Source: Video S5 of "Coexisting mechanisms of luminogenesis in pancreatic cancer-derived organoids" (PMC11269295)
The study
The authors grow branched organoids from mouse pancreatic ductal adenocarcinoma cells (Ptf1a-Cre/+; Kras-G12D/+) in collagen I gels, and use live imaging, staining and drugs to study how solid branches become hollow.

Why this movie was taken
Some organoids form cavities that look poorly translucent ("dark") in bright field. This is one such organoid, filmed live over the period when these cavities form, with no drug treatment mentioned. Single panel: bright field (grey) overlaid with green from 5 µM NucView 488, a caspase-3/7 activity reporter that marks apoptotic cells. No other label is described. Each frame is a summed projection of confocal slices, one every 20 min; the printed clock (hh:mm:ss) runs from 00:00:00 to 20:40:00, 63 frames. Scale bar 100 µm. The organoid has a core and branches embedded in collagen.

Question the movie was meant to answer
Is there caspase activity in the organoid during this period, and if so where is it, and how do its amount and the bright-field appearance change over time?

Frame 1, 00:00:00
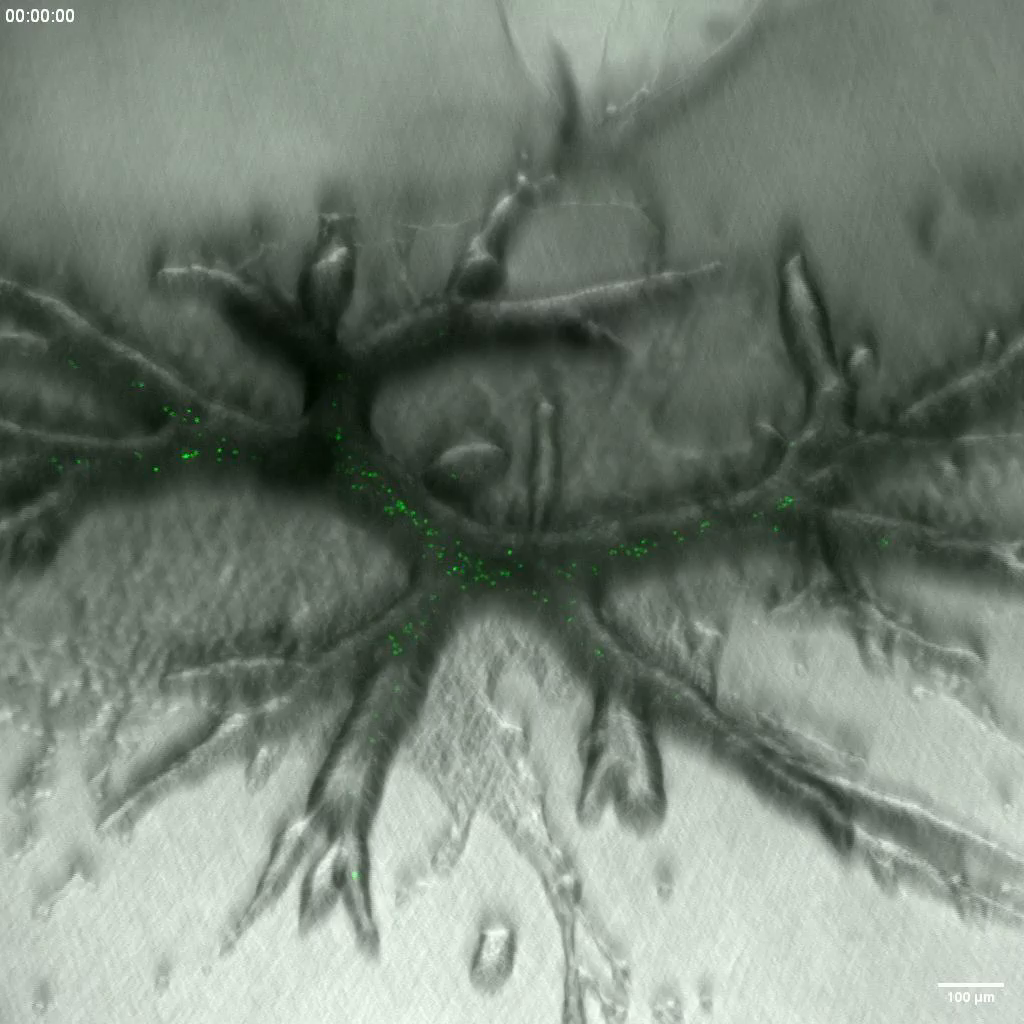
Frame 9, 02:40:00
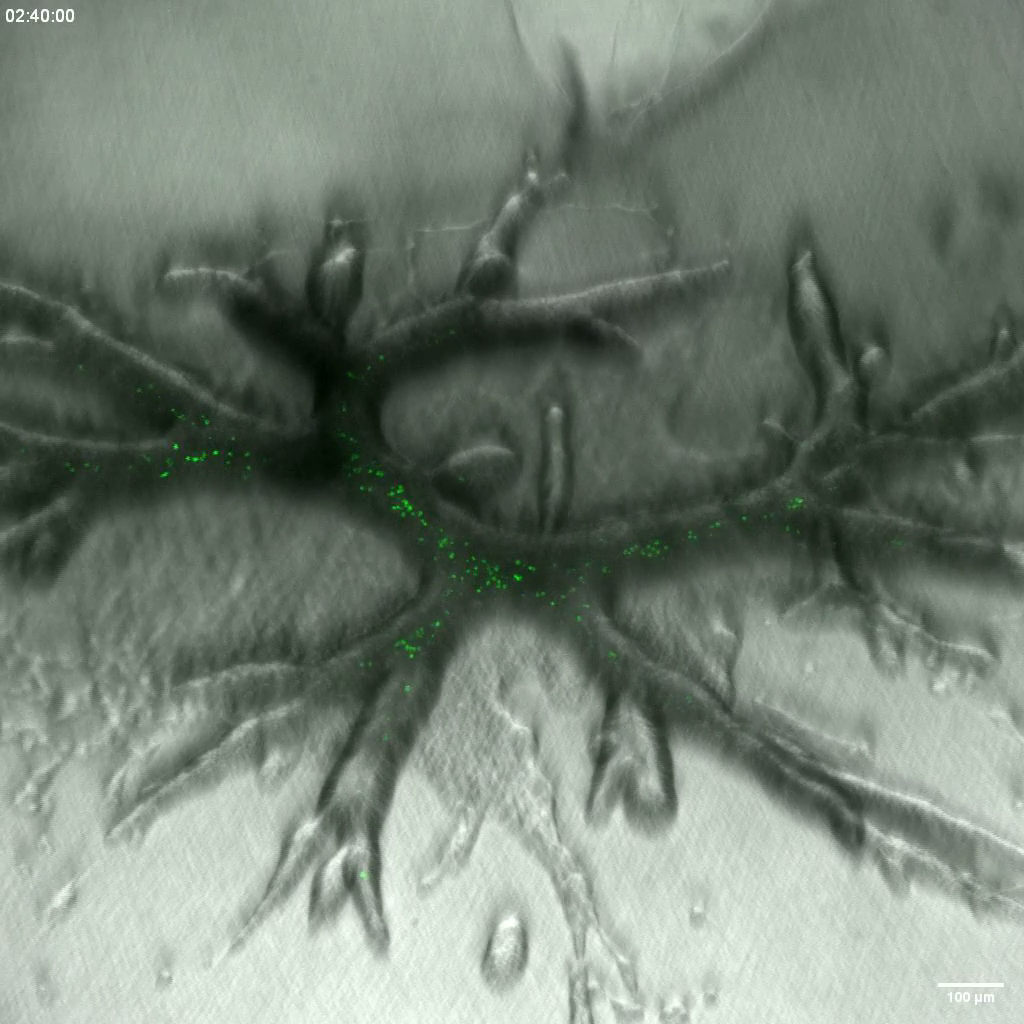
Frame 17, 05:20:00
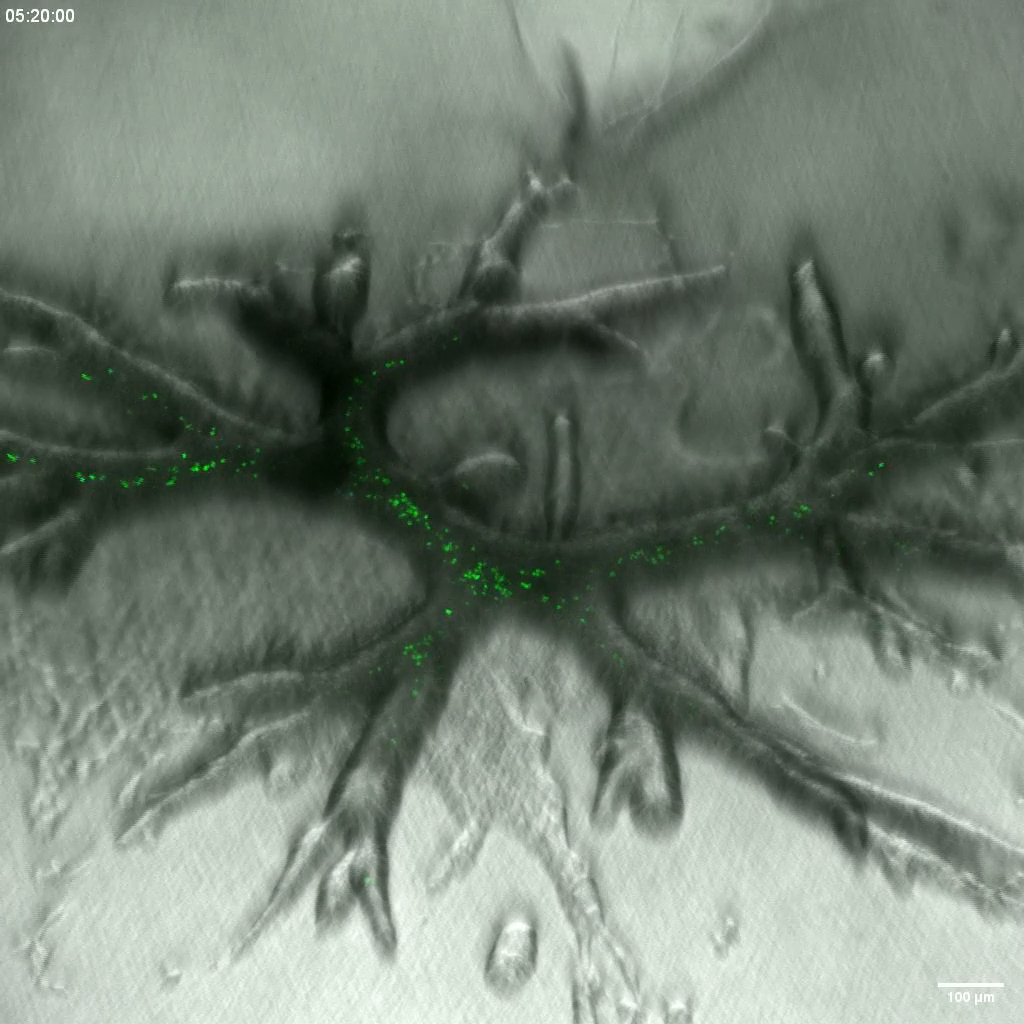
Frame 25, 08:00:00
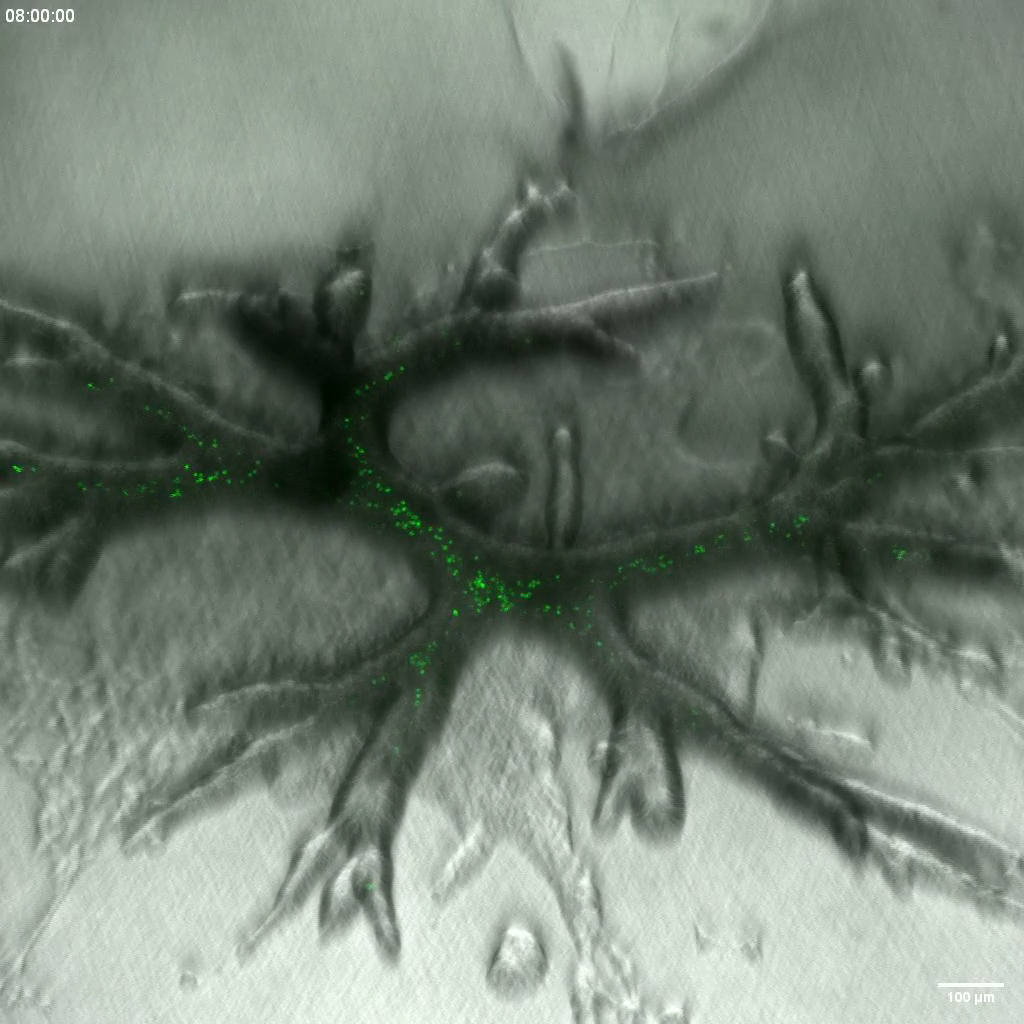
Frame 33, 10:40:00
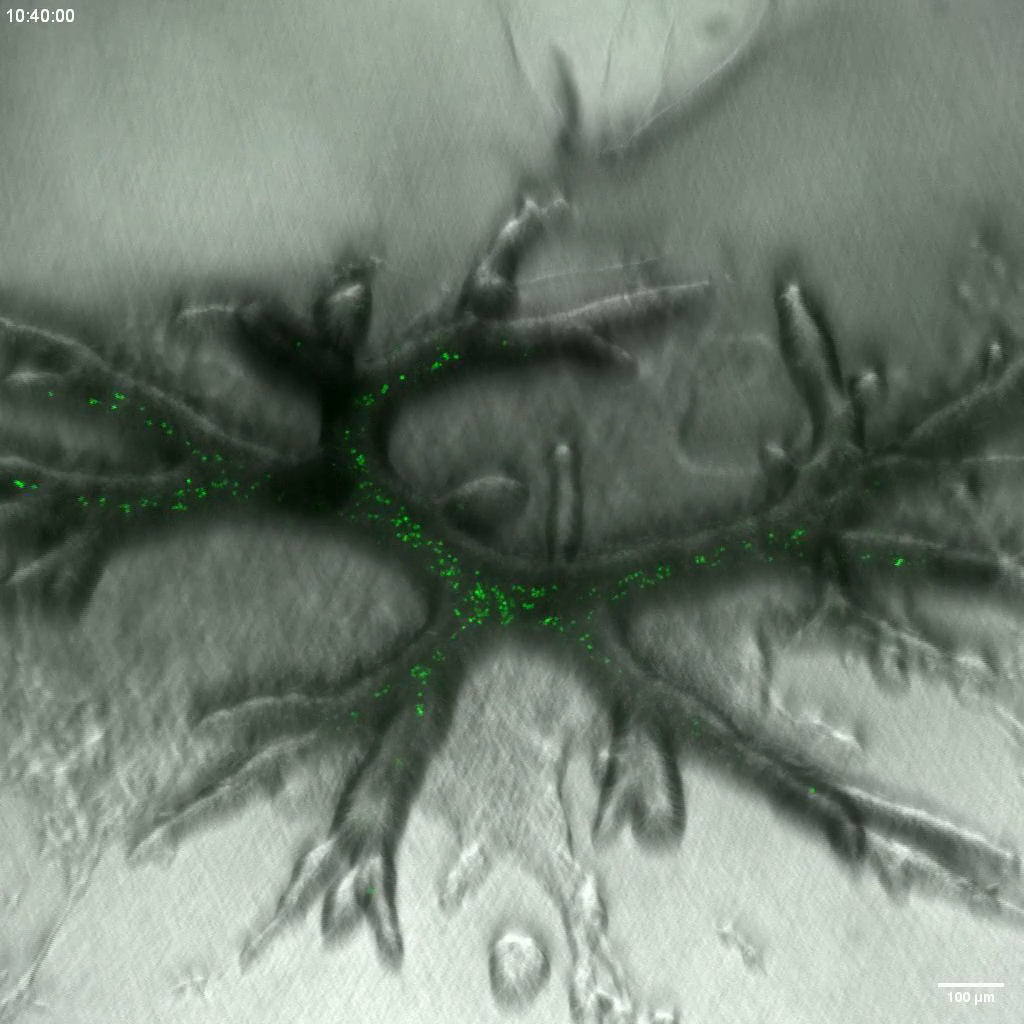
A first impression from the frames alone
Caspase-positive nuclei build axial files inside a label-free rim while the same tissue loses translucency. Seen: NucView-labelled nuclei start sparse along the core and trunk axes. They become near-continuous files and a dense core patch (labelled area about fivefold by the notes' estimate), while the outer rim and most tips stay unlabelled. The core axis darkens by about a quarter over the same period. Known: NucView reports caspase-3/7 and its freed dye stays on DNA, so the label accumulates. Inference: inner cells die one by one and their corpses are retained where a poorly translucent cavity would form. No open lumen is resolved, so death may cause, follow or merely accompany hollowing.

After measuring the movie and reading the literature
Dying cells fill the organoid's central axis
In one pancreatic cancer organoid, cells carrying a cell-death reporter build up over 20 hours along the middle of the thick cords and hardly at all near their edges, as the source paper already reports, while the darkening seen alongside also affects tissue without the reporter.

What this movie cannot test comes first. No caspase inhibitor was applied, and the projection has neither depth nor cell outlines, so it cannot show that death makes the cavity, or whether cells died in place or were extruded first.

What is seen, in one organoid, is a striking place for death. In the last frame 164 of 167 reporter spots in thick cords sit in the inner 60% of the distance from edge to axis, and 49 of 53 already do in the first frame. A cord with deaths spread evenly would project about 29 spots into the outer part; 3 are there. Only 1 of 173 spots lies in thin branches. The labelled area grows fivefold, and spots rise from 61 to 173, faster in the second half. Half are found again in place after 3 h and a quarter after 12 h, against about 10% by chance, so at least part of the label stays where it arose. A cap of surface cells above the axis would look similar and is not excluded.

The second half of the finding, that the same tissue loses translucency, is true but not specific. Thick axes darken by 25%, yet the rim darkens by 18%, unlabelled axes by 20% and thin branches by 14%. Of 90 tiles without label gain, 80 darken; all 41 strongly labelled tiles do. Cords thicken by a fifth over the film, which alone could darken them (inference). Labelled tiles darken more (rho -0.43; -0.37 after controls), but with labelled pixels excluded the link falls to -0.17, within chance for shifted maps. In several regions, including the neck, darkening reaches its halfway point before the label does, which does not favour death as the source of darkness there.

The source paper already states central, in-place death correlated with darkening, shows this movie as Fig 3A and counts events in six organoids. It adds a clear lumen with few deaths, darkening before cavities and later clearing. I viewed Figs 1-5 and S1-S3. Text searches found no caspase-inhibitor experiment. Inner-cell apoptosis hollowing epithelium is established in mammary acini, and apoptotic extrusion into lumens in these organoids.

So the association is real and not new. I put 85% on truly central death in this organoid and 60% on its contributing materially to hollowing. What remains is a modest caution: here, darkness alone is a poor local marker of death. Cleared sections with membrane label, plus caspase inhibition, would decide it.

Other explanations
1. Thick axes merely contain more cells in projection. Against: about 29 outer spots expected, 3 seen. About 5%.
2. Only a superficial cap over each cord is imaged, so surface cells project onto the axis. Not excluded without z; a full shell would enrich the edges and is contradicted. The label-poor dark knot shows depth loss is possible. About 10%.
3. Darkening is mainly thickening, contraction, focus or illumination. For: 80 of 90 unlabelled tiles darken, cords thicken by a fifth, null-level coupling after exclusion. Against: labelled tiles darken more (26% vs 16%) and rho is -0.37 after controls. About 60% as the main source of darkening; does not explain the label.
4. Late dye entry or accumulation makes old deaths look new. The label is cumulative (established), so area is not a rate. Against: new places and a faster second half, though dye-entry delay is untested. About 10%.
5. Cells leave the epithelium, then die in the axis. Not excluded without membranes; the paper says 'in place'. About 20%.
6. Crowding or poor supply in thick cords kills central cells, hollowing being a by-product. Fits thickness dependence; untested. About 35% as trigger, compatible with cavitation.

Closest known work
Nearest: PMC11269295 (source; passages, Figs 1-5, S1-S3 opened): same movie and same conclusion. Left over: an edge-to-axis spot count and the control that unlabelled tissue also darkens. PMC9445099 (opened, passages): same organoid system; day-13 caspase-3 stain and cells extruded into the lumen undergoing apoptosis, not an axial build-up before opening. PMC3689819 (opened, passages): MCF10A acini, p21/PUMA needed for clearance of inner cells; same principle, different tissue, with perturbation. PMC5488158, PMC4845990: search hits on mammary end buds, not opened.

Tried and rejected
Clipping as the cause of the unlabelled rim: rejected, except that bright tips are weaker. Filled cylinder: rejected. Rigid drift correction: failed in some windows, optical flow used. Outer label rise late in the film: seen after warping, not in unwarped spots, dropped. Order of label and darkening: not established; early label vs late darkening rho -0.23, early darkening vs late label -0.14, tiles not independent; several regions reach half-darkening before half-label, e.g. neck 7.0 vs 13.3 h, against death preceding darkness there. Strong local coupling: not robust.

